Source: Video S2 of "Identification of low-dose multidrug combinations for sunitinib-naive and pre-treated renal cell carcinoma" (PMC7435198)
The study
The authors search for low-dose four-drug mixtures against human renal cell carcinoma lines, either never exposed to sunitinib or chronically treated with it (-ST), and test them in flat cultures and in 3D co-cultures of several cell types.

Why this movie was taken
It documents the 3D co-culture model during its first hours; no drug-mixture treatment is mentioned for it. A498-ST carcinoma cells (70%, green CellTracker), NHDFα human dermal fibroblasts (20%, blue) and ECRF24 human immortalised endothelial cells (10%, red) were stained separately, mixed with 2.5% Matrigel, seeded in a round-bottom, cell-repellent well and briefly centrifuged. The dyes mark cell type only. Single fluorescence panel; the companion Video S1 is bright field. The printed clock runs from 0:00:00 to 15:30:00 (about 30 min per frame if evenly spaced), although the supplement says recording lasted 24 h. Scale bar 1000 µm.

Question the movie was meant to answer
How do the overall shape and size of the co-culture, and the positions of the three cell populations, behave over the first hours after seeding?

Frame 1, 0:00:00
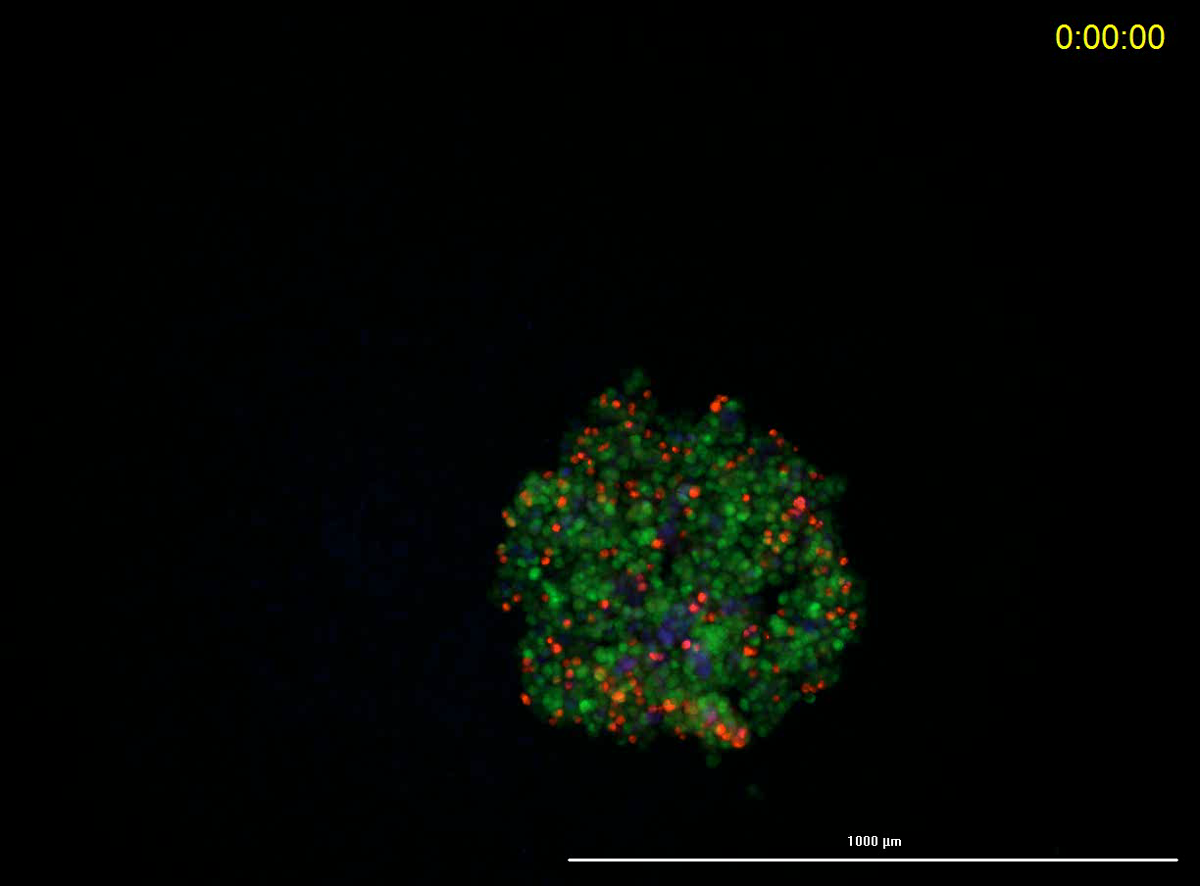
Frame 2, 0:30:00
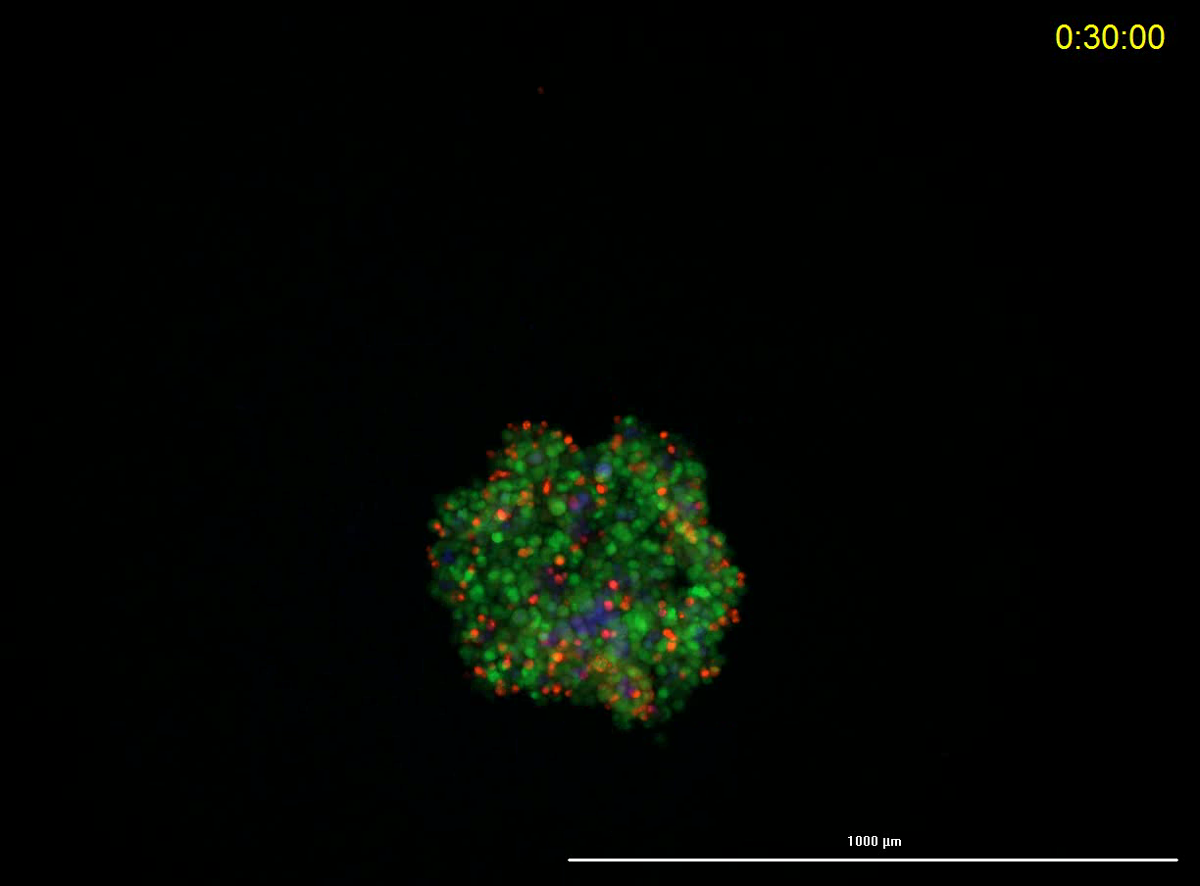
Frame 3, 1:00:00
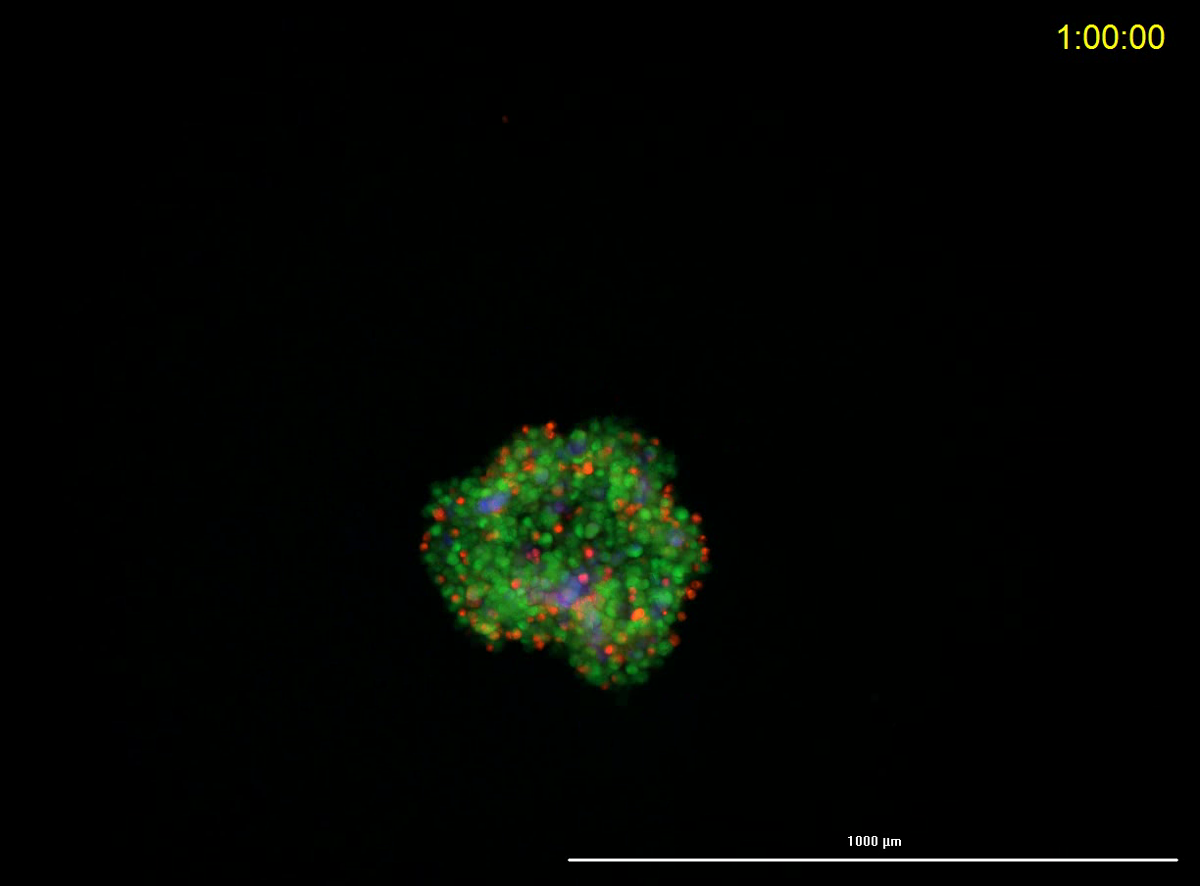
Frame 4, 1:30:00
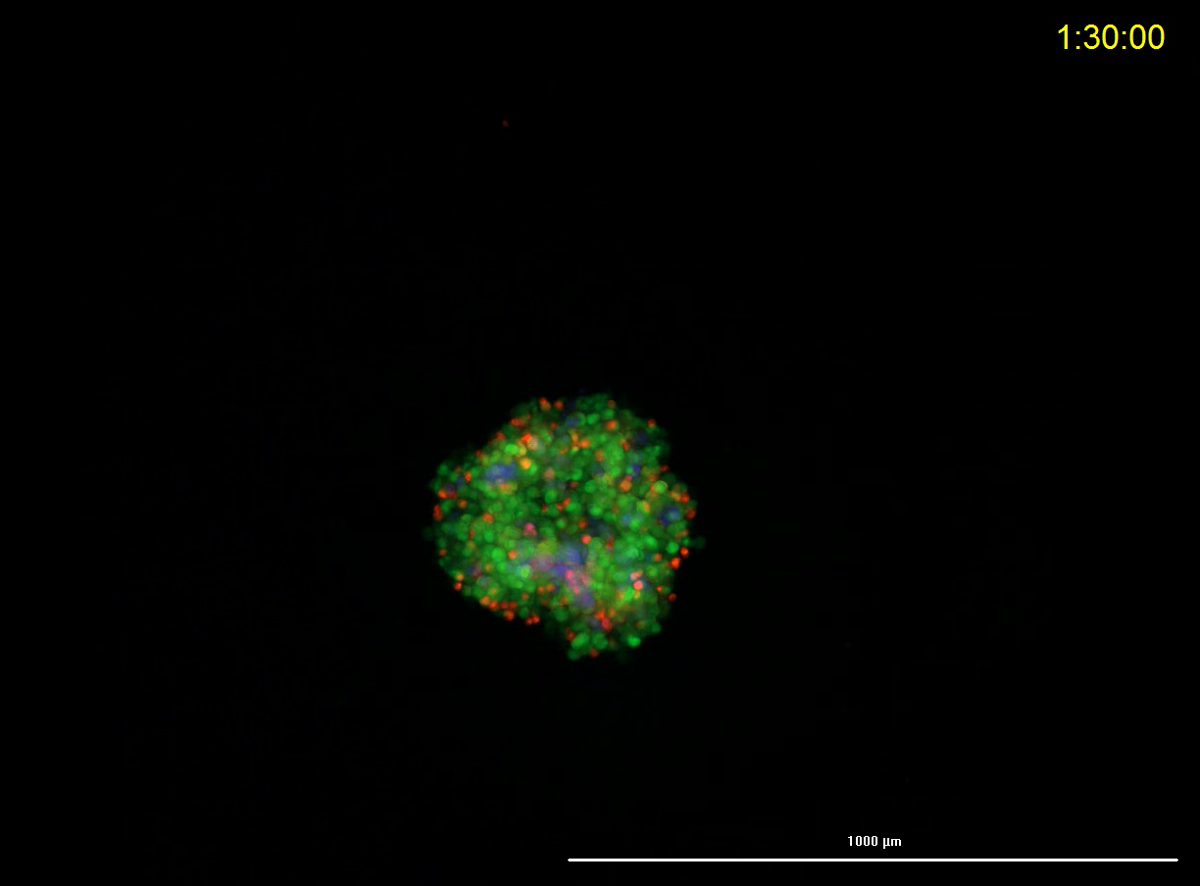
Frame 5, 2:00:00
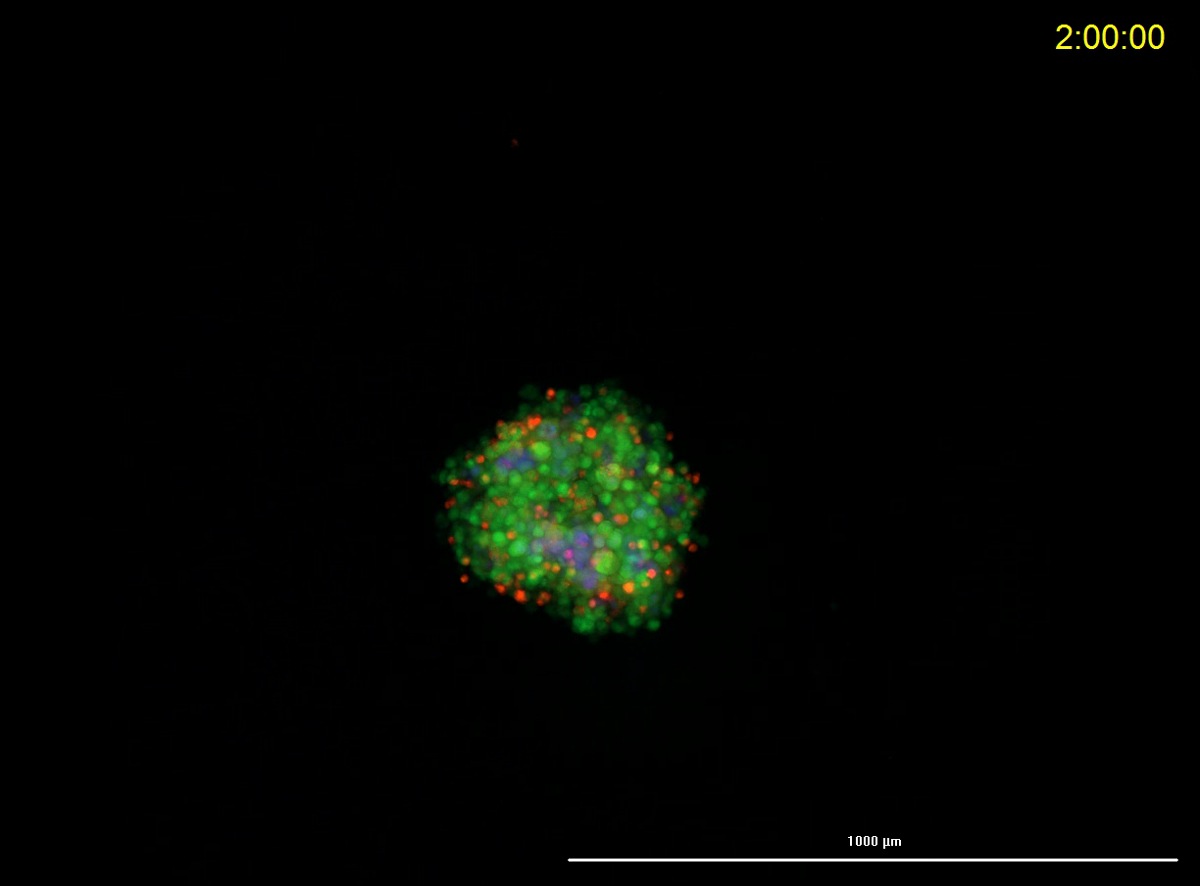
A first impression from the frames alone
Separate fibroblast patches join into one off-centre core at a place already marked at seeding. Seen: a central-lower fibroblast patch is present at 0:00 and can be followed through contraction. An upper-flank patch stands out from 1:00, signal links the two from about 6:30, and one domain is present by 10:30-12:30. Endothelial cells stay mostly dispersed meanwhile. Inference: the core may grow from a fibroblast clump already present at seeding, by recruitment and bridging, rather than sort out of a uniform mixture. Differential adhesion or fibroblast contractility could drive the joining. Final core position may therefore depend on mixing history, which matters for how reproducible the drug-test model is.

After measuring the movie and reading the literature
Fibroblast patches in a tumour spheroid merge centrally
In the single kidney-cancer spheroid filmed, fibroblasts scattered at seeding gathered within about 12.5 hours into one nearly central mass that includes their largest early cluster, much as cell-sorting studies would lead one to expect.

What the movie cannot show comes first. There is one labelled spheroid, seen in one plane, with no manipulation. Whether the early fibroblast clump causes the core, or whether adhesion or contractility drives joining, is untested. A different well in Fig. 3a shows no clear compact core at 12 or 24 h, so the finding may not be general.

The event itself is there. After removing green spill-over, fibroblast signal breaks into about 30 patches at 0:00, 13 at 1:00, two to four from 4:00 to 12:00 and one from 12:30. The lower patch is present from the first frame. The upper-left one brightens abruptly at 1:00 and its earlier history is not reliably traced. From 4:00 to the end their peaks approach from 136 to 74 um while spheroid diameter changes only from 317 to 290 um, so shrinkage alone is not enough. Signal between them starts to rise at about 4:30, is partial at 6:30 and jumps at 12:00-12:30. The reader's dates are fair, though they move with threshold.

That jump coincides with a small loss of sharpness. Blurring the previous frame to match does not recreate the bridge. Little in-plane rotation occurs, but out-of-plane overlap remains possible.

The reader contrasts growth from a clump with sorting from a mixture. Both are seen. Fibroblast rms radius falls from 0.59 to 0.33 R while carcinoma stays near 0.66. Meanwhile the lower domain carries 54% of thresholded fibroblast signal at the start and about 80% by mid-film.

Is the seeding pattern special, and is it remembered? Evidence is mixed. An intensity test finds a fibroblast clump at 0:00 beyond chance and none for endothelial cells, but a count test does not (p=0.08-0.14). With radial profile removed, the 0:00 fibroblast map correlates with 12:30 at 0.68 and 15:30 at 0.59, the endothelial map at about zero. Yet ranks are only 2 and 4 of 36 correlated rotations, and the centroid direction wanders early. The final offset is about 20 um. Positional memory is suggestive and modest.

Video S1 is the same spheroid in bright field, so there is no replicate. The passages read in the paper say only that dyes visualised formation; Fig. S7A could not be opened.

Fibroblast cores in co-seeded carcinoma spheroids are documented, including dependence on carcinoma type and assembly history, and sorting by domain coalescence is established in simulation. I read this as a known process in one renal spheroid. Only the seeding-cluster bias would be less familiar, and it needs many wells tracked in 3D.

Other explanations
1. A pre-existing clump decides where the core forms, rather than sorting (the reader's inference). For: largest patch present at 0:00 and traceable; fibroblast map memory absent from endothelial cells. Against: 30 dispersed patches also collapse inward and the core drifts centrally; clump count test negative. Clump and sorting are not alternatives. As a causal claim about 15%.

2. Patches at different depths coming into focus or superposing as the sheet rounds up. For: single image plane or projection, a sharpness step exactly at f25-f26, upper patch appears abruptly at f3. Against: matched blur does not make the bridge; patches converge before the step; little in-plane rotation. Out-of-plane tilt and overlap cannot be excluded. About 20-25% as a major contributor to the last joining step, near 5% as the whole effect.

3. Passive compaction. For: diameter falls 38% over the film. Against: d/R falls from 0.83 to 0.51 after f16 while diameter changes under 10%. Rejected as sole cause.

4. Bleaching, spill-over, dye transfer or path-length weighting to the centre. For: blue falls by a third; green spills at about 0.24. Against: green subtracted; green radius stays near 0.66 while fibroblast reaches 0.33. Unlikely as a whole.

5. Random placement gives one large patch anyway. Plausible: count test p=0.08-0.14, intensity test p below 0.01 at f1-f2. Not settled.

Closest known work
Nearest: PMC13684131 (opened, passages): co-seeded cancer/CAF spheroids; CAFs gather at the core with MCF7, T47D, PANC-1 and hPAF and stay mixed with others; EMT state and assembly chronology determine layout. Same: fibroblast core after co-seeding, dependence on assembly history. Differs: no renal line among its eight, end-point radial profiles for co-seeding, no tracing of an initial clump. Left as new: only a time course in one renal spheroid and a possible positional memory of the seeding cluster.

PMC11246882 (opened, passages): HT-29 and MCF-7 surround a fibroblast core, others do not. Same end state; histology, no kinetics in the passages read.

PMC4116160 (opened, passages): tumour cells and fibroblasts sort and cluster independently in heterospheroids. No seed tracking in the passages read.

PMC6506470 (opened): same group's colorectal co-culture with CellTracker and 30 min movies; endothelial cells lie near fibroblasts in the centre; two growths joined through fibroblasts and endothelial cells; SW620 fibroblasts spread throughout. No patch-merging analysis in the passages read.

PMC7788919 (opened, passages): ES cell sorting; GFP-positive cores of two colliding spheroids appear to fuse. Same principle, other cells.

PMC8389523 (opened, passages): simulated sorting proceeds by diffusion and coalescence of domains.

PMC12731055 (opened, passages): MRC-5 core in A253 spheroids at 48 h.

PMC8197009 (opened): same cell types; passages read do not describe fibroblast position.

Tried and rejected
- Blur as cause of the bridge: 1.1-2.0 px matches the later sharpness and leaves the saddle unchanged; 14 px would be needed for f22 to reach 0.73.
- Pure compaction: d/R falls late.
- Rotation: about 16 degrees in total, in plane only.
- Peak-count clump test: negative at f1-f3.
- Intensity clump test: positive at f1 and f2, p=0.01 at f3, but p=0.23 at f7 where the patch is obvious, so a negative from it means nothing once cells crowd.
- Rotation test on raw maps shares a radial profile; redone with it removed and with the endothelial map as comparison. Ranks 2/36 (f26) and 4/36 (f32) remain, with correlated rotations.
- Bright-field darkness as fibroblast proxy: correlation 0.01-0.13 up to f10, 0.51 late; no use for early patches.
- Checks gave no results; redone in checks. Fig. S7A could not be opened.

